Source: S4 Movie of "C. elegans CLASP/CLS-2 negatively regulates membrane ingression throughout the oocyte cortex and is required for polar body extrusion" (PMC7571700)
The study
The authors film live C. elegans oocytes to ask how the structure of the meiotic spindle relates to polar body extrusion, the very unequal division that discards chromosomes. They compare control oocytes with oocytes lacking one of three proteins needed for spindle assembly: CLS-2, KLP-18 or MEI-1.

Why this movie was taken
It is one of two control movies for membrane behaviour during meiosis I. The oocyte was cut out of the mother (ex utero) and filmed by spinning disk confocal microscopy. mCherry::PH marks the plasma membrane (black, on a light background); GFP::H2B marks the chromosomes (magenta). Single panel. Each frame projects the 5 focal planes, 1 µm apart, that contain most of the meiotic chromosomes (sum projection for membrane, maximum projection for histone). Images were taken every 10 s; playback is 5 frames per second. No clock or scale bar is visible in the frames supplied.

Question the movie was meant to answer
In a control oocyte, how does the plasma membrane behave near the chromosomes and around the rest of the cell during meiosis I, and what happens to the chromosomes?

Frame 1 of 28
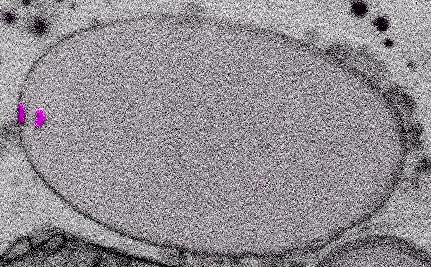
The fertilised C. elegans oocyte is partway through meiosis I, already in anaphase: the GFP::H2B chromosomes form two separate, roughly parallel masses at one end of the cell, one against the plasma membrane and the other a short way inward. That arrangement means the acentrosomal spindle, unlabelled here, lies perpendicular to the cortex, so the outer set is placed for disposal in the first polar body and the inner set for retention.

Discarding so little cytoplasm with half the chromosomes requires a very lopsided cytokinesis. In other work on these oocytes, actomyosin contractility across the whole cortex drives transient membrane furrows, while the cortex over the spindle is thought to be locally weakened, so that it bulges outward. A contractile ring assembles there, ingresses past the outer chromosomes and constricts between the two sets. Spindle signals probably help position this ring, which is why the study removes CLS-2, KLP-18 or MEI-1; this control sets the baseline.

For now mCherry::PH traces a mostly smooth oval, with no clear furrow around the cell and no resolved bud or ingression beside the chromosomes. Chromosome separation has therefore begun before any obvious membrane deformation in these planes. The patchy membrane signal outside the oocyte probably belongs to maternal tissue or debris from dissection.

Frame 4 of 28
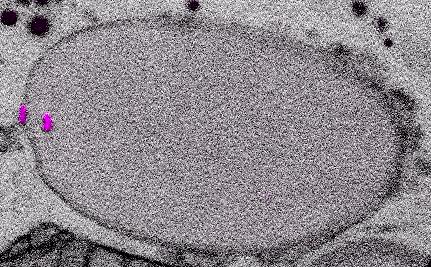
The oocyte is still in anaphase and is beginning to reshape its cortex around the chromosomes it will discard. Over about 30 s the GFP::H2B masses move apart steadily, by roughly a third of their starting separation. Almost all of this comes from the inner set moving deeper while the outer set stays at the cell edge. In other work, microtubules assembling between the separating sets, which depend on CLS-2, push them apart (PMC5684144); with the outer set against the cortex, such a push would mostly displace the inner one.

The mCherry::PH membrane beside the outer set was smoothly rounded at first, but by the third frame it has drawn inward, more on one flank, leaving the outer chromosomes on a slight protrusion. This is probably early ring ingression combined with cytoplasmic pressure bulging the softened cap, though no closed ring is resolved. The blurrier membrane elsewhere coincides with a focus shift, so I would not call it furrowing.

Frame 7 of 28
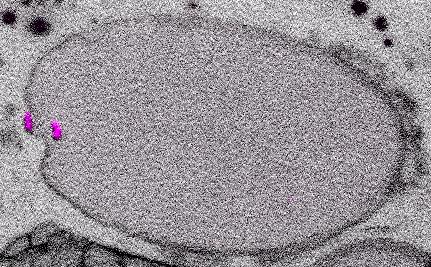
The oocyte is now cutting in beside the spindle, and the furrow is strongly lopsided. Over about 30 s the mCherry::PH membrane on one flank of the chromosomes goes from a smooth curve to a flattened edge and then a distinct notch, with a rounded shoulder of cytoplasm beside it. The notch reaches a depth between the two GFP::H2B sets, where a ring must close to separate them. The opposite flank bends in only slightly, so any ring is probably ingressing unevenly or is tilted relative to these planes; no closed neck is visible.

Anaphase separation has slowed, the gap growing by only about 15%. Unlike before, both sets move inward and toward the notched flank, the inner one farther. This suggests that the cortex is sinking with the spindle attached or confined beneath it, rather than the outer set being pushed outward in a bud.

Away from the chromosomes, a small kink appears on the nearby membrane in the last frame, possibly a starting cortical furrow.

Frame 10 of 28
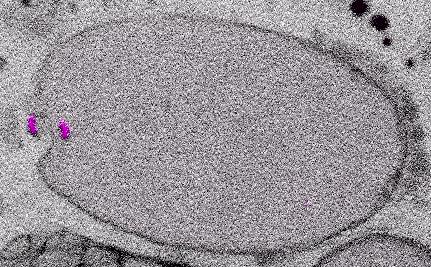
The oocyte is now drawing cortex in on both flanks of the spindle, so the furrow is becoming less one-sided. The existing notch deepens a little and stays level with the gap between the GFP::H2B sets. On the opposite flank, patchy mCherry::PH signal appears within 10 s just inside the outer chromosomes and persists. This is probably membrane folding behind them, as expected of a contractile ring passing the outer set, but no continuous neck or sealed bud is resolved.

The chromosome gap widens by only about 10%. Both sets still move inward, the inner one about twice as far, and their axis turns slightly. Anaphase elongation therefore continues slowly while the whole assembly sinks.

The cortex also shifts unevenly: the shoulder on the newly folding flank flattens and retreats, while the one beside the notch bulges slightly outward, perhaps as contraction displaces cytoplasm. The kink noted earlier smooths away, so it was at most a transient furrow.

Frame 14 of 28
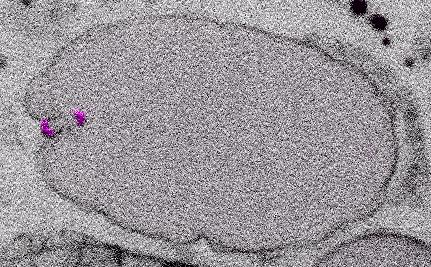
The oocyte's cortex is now contracting well away from the spindle as well as beside it, and furrows appear around the cell. Along the long sides, mCherry::PH shows shallow kinks within 10 s. The one on one side fades, while on the other a broad, scalloped inward fold forms and narrows to a sharp notch. Such short-lived, shifting furrows fit the shallow ingressions that global actomyosin contractility makes in other control oocytes (PMC10569601). The membrane at the far pole also draws back from the material outside it.

Beside the spindle, the shoulder opposite the original notch swells outward, leaving the outer chromosomes in a recess between two lobes. Both GFP::H2B sets sink by similar amounts and separate by only about 8% more in 40 s, so anaphase elongation is still slowing but has not stopped. Their axis swings by nearly 30°, probably pushed by uneven cortical flow. The outer set bends from a bar into a shallow cup with its hollow toward the inner set, perhaps because its edges are drawn in with the membrane. Membrane traces extend inward from both edges of this set, at times outlining a pocket. This is probably the ring advancing as a tube between the sets, but closure is not resolved.

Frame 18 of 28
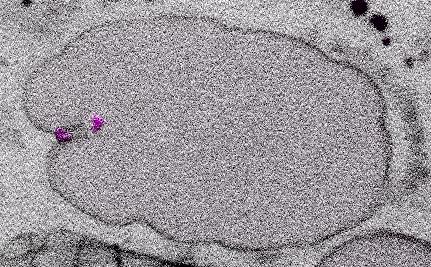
The oocyte is carrying the outer chromosomes deeper into a cleft while its membrane advances between the two sets. Both GFP::H2B masses sink by about half their separation, whereas the gap grows by only about 6% and the axis stops swinging. Anaphase elongation is therefore nearly finished, and cortical movement dominates. The outer mass changes from a bent bar to a smaller clump, and its signal falls by about a third relative to the inner set. Compaction alone should brighten it, so it is probably turning or starting to leave the projected planes, although overlying membrane may darken it too. One lobe stays in place while the other retreats, so the cleft deepens mostly against the first.

mCherry::PH traces inside the outer set, first uneven, end as two roughly parallel lines reaching most of the way to the inner set. This strengthens the case for a contractile ring drawn inward into a tube around the central spindle. The lines remain apart, so closure is not shown.

Elsewhere, the earlier sharp notch flattens as another fold forms nearer the chromosomes and deepens over 10 s. Shallow dents shift on the opposite side, and the far pole retracts further, consistent with continuing global actomyosin contractility.

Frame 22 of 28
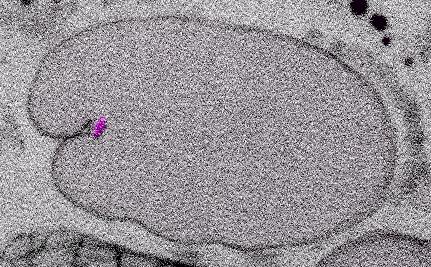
The oocyte's two lobes close against each other, so the cleft beside the spindle becomes a narrow seam reaching almost to the retained chromosomes. The separated mCherry::PH lines come together over most of their length within about 20 s into one darker line, as expected of two membranes pressed together, but they still fork at the inner tip beside the retained set. This could be the ring-drawn tube constricting, but a section through the cleft beside it would look similar, so abscission is not shown.

The outer GFP::H2B set, already dimming, starts this interval at about half its previous signal, is barely detectable 10 s later and then gone. The inner set keeps its brightness, so bleaching is not the cause, and chromatin is unlikely to be destroyed that fast. The discarded set has most likely left the five projected planes, perhaps as the polar body tips or is squeezed sideways. The inner set stays at about the same depth and becomes a straight bar, probably by rotating.

Cortical contraction elsewhere is still strong. The fold along one long side shallows, then returns over 20 s to its deepest, about 4% of the cell's length, while the far pole briefly dents inward and rounds out again. Only in the last frame does the fold relax by half, which may be the first sign of contractility waning.

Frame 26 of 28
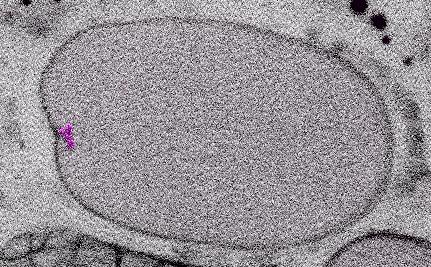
The oocyte is relaxing its cortex, and the cleft that carried the spindle inward is disappearing. Over 40 s the seam between the two lobes turns into an open V, then a shallow dent, then a nearly flat edge, while the larger lobe draws back. The lobes part a little at the mouth, but most of the shortening comes from the inner tip moving outward. The outer part of the seam was therefore the cleft between the lobes. The inner end withdraws rather than opening, so a polar body neck there, or one that has slipped out of the planes, is not excluded.

The retained GFP::H2B chromosomes travel outward with that tip by almost a tenth of the cell's length, fastest as the seam opens. They may be tethered to the cortex by remaining central spindle, or simply carried by returning cytoplasm.

The fold along one long side disappears within 10 s and does not return, so contractility is probably subsiding globally.

The outer set does not visibly reappear. The remaining mass becomes irregular, with a projection touching the membrane, from rotation, loosening or overlap with discarded chromatin. In the study's other control oocyte, both sets also sink into a cleft and return, ending side by side along the surface with membrane signal between them. Extrusion is therefore plausible here, but no polar body is resolved, and regression cannot be excluded.

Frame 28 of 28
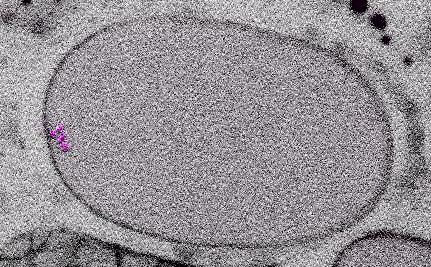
The oocyte finishes rounding up after its contractile phase. The shallow dent beside the chromosomes flattens within 10 s and then bows gently outward, while the neighbouring lobe draws back slightly. mCherry::PH now follows a smooth oval with no furrows anywhere, so the cortical contraction that accompanied anaphase has evidently subsided and internal pressure can restore the shape.

The retained GFP::H2B chromosomes ride outward with the recovering membrane, keeping a nearly constant distance from it. This fits either tethering to the cortex or passive carriage by cytoplasm. Their mass loosens into several small foci, probably individual chromosomes becoming distinguishable as the tight anaphase array disperses. From other work, these chromosomes next assemble a meiosis II spindle near the cortex without forming an interphase nucleus.

One small focus lies against the membrane; it could be a retained chromosome or the edge of discarded chromatin. No polar body is resolved in these planes, so successful extrusion remains likely for a control but is not demonstrated here.

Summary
The fertilised oocyte discards half its chromosomes by coupling anaphase to contraction of its cortex. At 0 s the GFP::H2B sets had already separated, the outer one against a smooth membrane. By 30 s they were about a third farther apart, mostly because the inner set moved deeper, and the membrane beside them began to draw in. A one-sided notch formed by 60 s and the other flank folded by about 90 s. By 130 s furrows had also appeared far from the spindle, as expected of the global actomyosin contractility known from other work (PMC10569601). Separation slowed steadily and had nearly stopped by about 170 s, while the cortex and both sets sank together. The outer set dimmed from about 170 s and was gone by 200 s; two cytoplasmic lobes then met along a seam reaching the retained chromosomes, while the deepest distant fold peaked. From about 220 s the distant folds vanished and the cleft shortened, mainly because its tip and the retained set moved outward together. By 270 s the oocyte was a smooth oval, with its chromosomes loosened into foci beside the membrane.

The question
The movie answers this partly. It clearly shows the membrane near the chromosomes forming an uneven, deepening cleft (frames 7 to 22), with shallower, transient furrows elsewhere (from about frame 11, a sharp notch around 14, the deepest fold at 21), all relaxed by frame 28. It also shows anaphase separation followed by inward movement of both sets, then return of the retained set to the cortex. Parallel membrane lines between the sets around frame 18 suggest a ring drawn into a tube, but the outer part of the later seam was the cleft between lobes. No closed neck or polar body is resolved, and the outer set's gradual dimming and loss probably mean it left the five planes. In the study's other control oocyte both sets stay visible and end side by side at the surface with membrane signal between them. Extrusion is therefore likely here but not demonstrated.

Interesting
First, the oocyte's outline ends roughly a tenth shorter and slightly narrower, and the far pole withdraws from material that stays behind. This could reflect perivitelline space forming as cortical granules are secreted, which other work places in anaphase I (PMC13245919). I am moderately sure of the retraction but unsure of the cause, since focus shifts contribute. Full-volume imaging with a cortical granule marker would test it.

Second, the retained chromosomes stay at the cleft tip and travel back with it. A central spindle remnant could tether them, or cytoplasm could carry them. The movement is clear, and the other control also shows sinking and return, but the mechanism is open. Imaging tubulin alongside cytoplasmic granules, then cutting the remnant by laser, would separate these.

Third, the furrow starts on one flank and the spindle axis swings as the lobes grow unequally. Uneven myosin or a tilted ring could cause this, or the viewing plane. Confidence is low; end-on imaging of labelled myosin in many oocytes would tell.

